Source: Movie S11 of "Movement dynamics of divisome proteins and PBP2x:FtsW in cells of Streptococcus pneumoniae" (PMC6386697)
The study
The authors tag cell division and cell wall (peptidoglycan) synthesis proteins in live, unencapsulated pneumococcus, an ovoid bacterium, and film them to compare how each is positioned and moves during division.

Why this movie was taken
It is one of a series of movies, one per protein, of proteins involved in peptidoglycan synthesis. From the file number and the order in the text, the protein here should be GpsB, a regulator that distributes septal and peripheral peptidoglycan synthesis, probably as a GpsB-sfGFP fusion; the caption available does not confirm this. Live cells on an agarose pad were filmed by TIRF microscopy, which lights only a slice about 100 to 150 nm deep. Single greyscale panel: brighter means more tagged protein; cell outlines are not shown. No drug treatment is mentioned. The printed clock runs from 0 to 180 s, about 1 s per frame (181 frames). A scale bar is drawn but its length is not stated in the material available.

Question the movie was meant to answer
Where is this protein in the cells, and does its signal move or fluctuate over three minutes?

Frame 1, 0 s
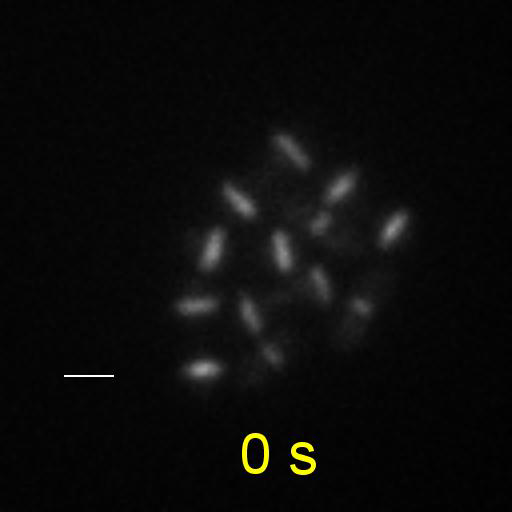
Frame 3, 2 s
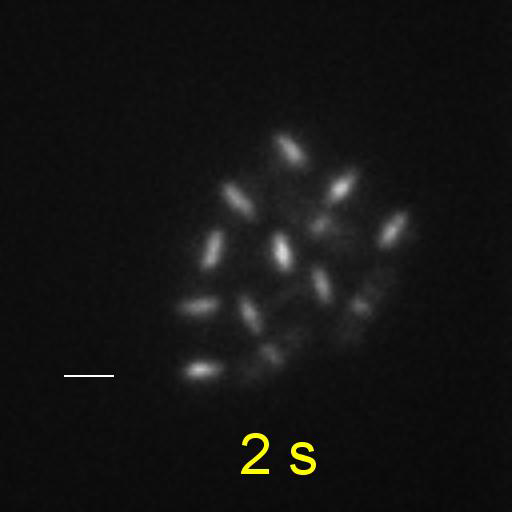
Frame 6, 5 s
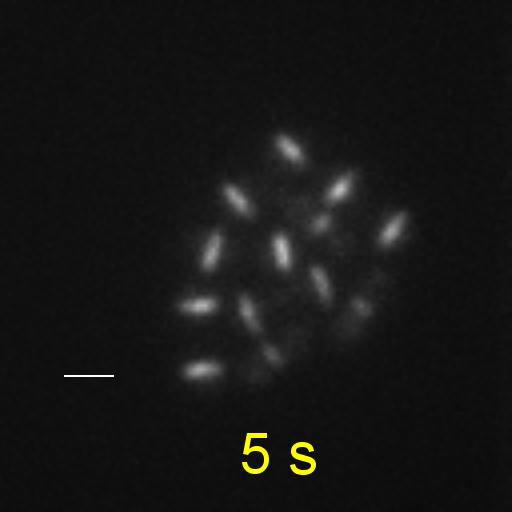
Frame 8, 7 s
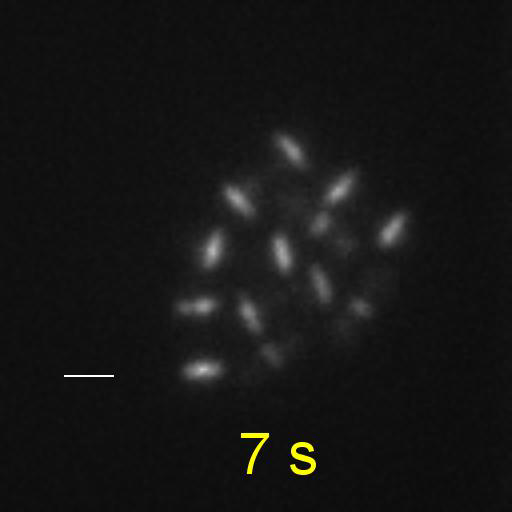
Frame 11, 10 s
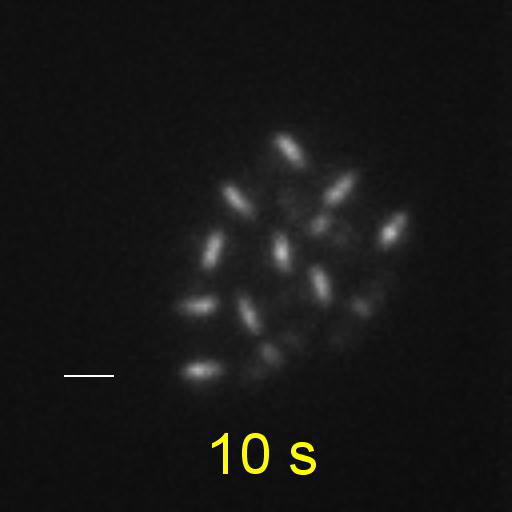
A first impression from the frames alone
The ten strong sites form five collinear sister pairs, and the outer weak cell is becoming a sixth. Seen: the strong bands fall into five couples. In each, the two bands are roughly parallel and the line joining them is roughly perpendicular to both. Centre-to-centre spacing by eye is about 1.3 to 1.5 scale bars. The two new sites in the outer weak cell end with a similar spacing, on either side of its fading central site. No persistent band lies midway between the members of a strong pair. Inference: each strong couple is two sister cells, still joined or just separated, that have already passed the protein to their own equators. The dim short bands are then old, nearly closed septa. The notes treated the strong bands as independent cells. The pairing argues that the three dim sites are late septa and not newly assembling rings. It also gives eight units, as expected if the cluster grew from one founder with near-synchronous cycles. The lineage part is a guess.

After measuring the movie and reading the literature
Dividing-protein bands form five end-to-end cell pairs
In one small cluster of pneumococci, filmed without cell outlines, the ten bright division bands line up as five end-to-end couples, most likely sister cells, while three dimmer units look like cells one step earlier, and one of the three is clearly caught moving the protein from its old division site to two new ones.

The deciding test is missing: this movie has no outlines and no history, so kinship of the cells is inferred, not seen.

Pneumococci divide in parallel planes across the long axis, so sisters lie end to end, each with a division ring at its middle. If the ten bright GpsB bands belong to sisters they should pair uniquely, with the joining line crossing both bands at right angles. They do. One of 945 pairings fits far better than the rest (11.6 degrees rms off perpendicular against 39.5), in 6 of 6 time windows, and beyond random angles and non-overlapping packed cells. Spacings are 1.27 to 1.58 um. Only three of five couples are near parallel; two are bent by 30 to 35 degrees.

One couple of five gives independent support: a faint spot near the midpoint of G-I fades within about two minutes, with six control spots negative. The other four show nothing comparable. It looks like the last trace of a shared septum, which is inference.

A calibration went partly against the reading. In the outlined EzrA movie some end-to-end bands belong to separately outlined cells, and the excess of pairs at this spacing is not significant (7 against 3.9, p = 0.08). MltG and FtsZ movies show none. Geometry alone therefore cannot certify any single couple; I put 'mostly sisters' at 0.8 and 'all five' at 0.5.

The three dim sites are most likely late septa. All three are shorter than every strong band (0.35-0.38 against 0.48-0.65 um) at similar thickness, and all have a lobe on each side. Hand-over is clear in one of three: the outer unit's centre falls by half while two new bands form about 1.36 um apart. The inner unit changes modestly; the lower unit's flanks stay flat. Central loss in those two is within the range of the strong bands. The sixth pair in the making is thus supported for the outer cell only.

The lineage idea stays untested. Eight units fit three divisions of one founder, or a deposited clump; doubling is 32.8 min and pad time is given only as a minimum of 30 min.

The source paper already reports late GpsB relocation, shows it in a demograph, draws end-to-end doublets and plots one new site from this field (Fig. S19A). A review says the same for synthesis proteins generally. What remains is a measurement on one cluster: real, ordinary, and of low novelty.

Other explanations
(1) Chance alignment: nulls p <= 0.002, but one cluster, ten bands; about 4%.
(2) Packing or growth pressure lines up unrelated neighbours: a hard-stadium model does not reproduce the pairing but has no growth forces, and in outlined S4 some end-to-end bands belong to separate cells; about 12%. The midpoint spot argues against it for G-I only.
(3) At least one couple is cousins or chain neighbours, most likely bent E-F or H-J; about 40%.
(4) Dim sites are newly assembling rings: against, they are short and lie between two lobes, 3 of 3; about 5%.
(5) Dim units are out of focus or poorly in the TIRF field: would not explain a shorter bar at the same thickness, nor rising flanks in the outer cell, but can explain the flat lobes of the lower cell as diffuse protein; about 10% for that cell.
(6) Bleaching or illumination drift explains the central loss: possible for the inner and lower cells, where the loss is within the range of strong bands; not for the outer cell, whose flanks rise.
(7) Rigid registration cannot create relative angles; residual drift is common to all bands.

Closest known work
PMC6386697 (opened, text passages, SI figures): same strain and movie; same late move of GpsB and end-to-end doublets drawn; differs only in not pairing these bands. PMC8563077 (opened, passages): review; synthesis proteins move to daughter equators as the septum finishes, and divided cells often stay in chains; no GpsB film. PMC3983041 (opened, passages): GFP-GpsB bands at septa; no live hand-over seen in passages read. PMC8687745 (opened, passages): EzrA and FtsZ regulators; no GpsB pairing found. Left as new: only the measurement of pairing in this one cluster and the fading midpoint spot in one couple.

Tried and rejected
Pair spacing growth as a sign of joined growth: no consistent increase. Nearest neighbour as pairing rule: fails. Midpoint remnant as a general marker: 1 of 5. Window-peak search for the remnant locked on the window edge; replaced by disc minus ring with controls. Outline strength between axial bands in S4 as calibration: weak separation, and several pairs cross cell boundaries. Falling central signal as proof of septum emptying: not separable from strong-band variation in 2 of 3 dim cells. Pairing excess in S12, S1 and S4 at the same spacing: not found; these movies show other proteins and mixed stages, and S12/S1 include a few label or scale-bar detections.

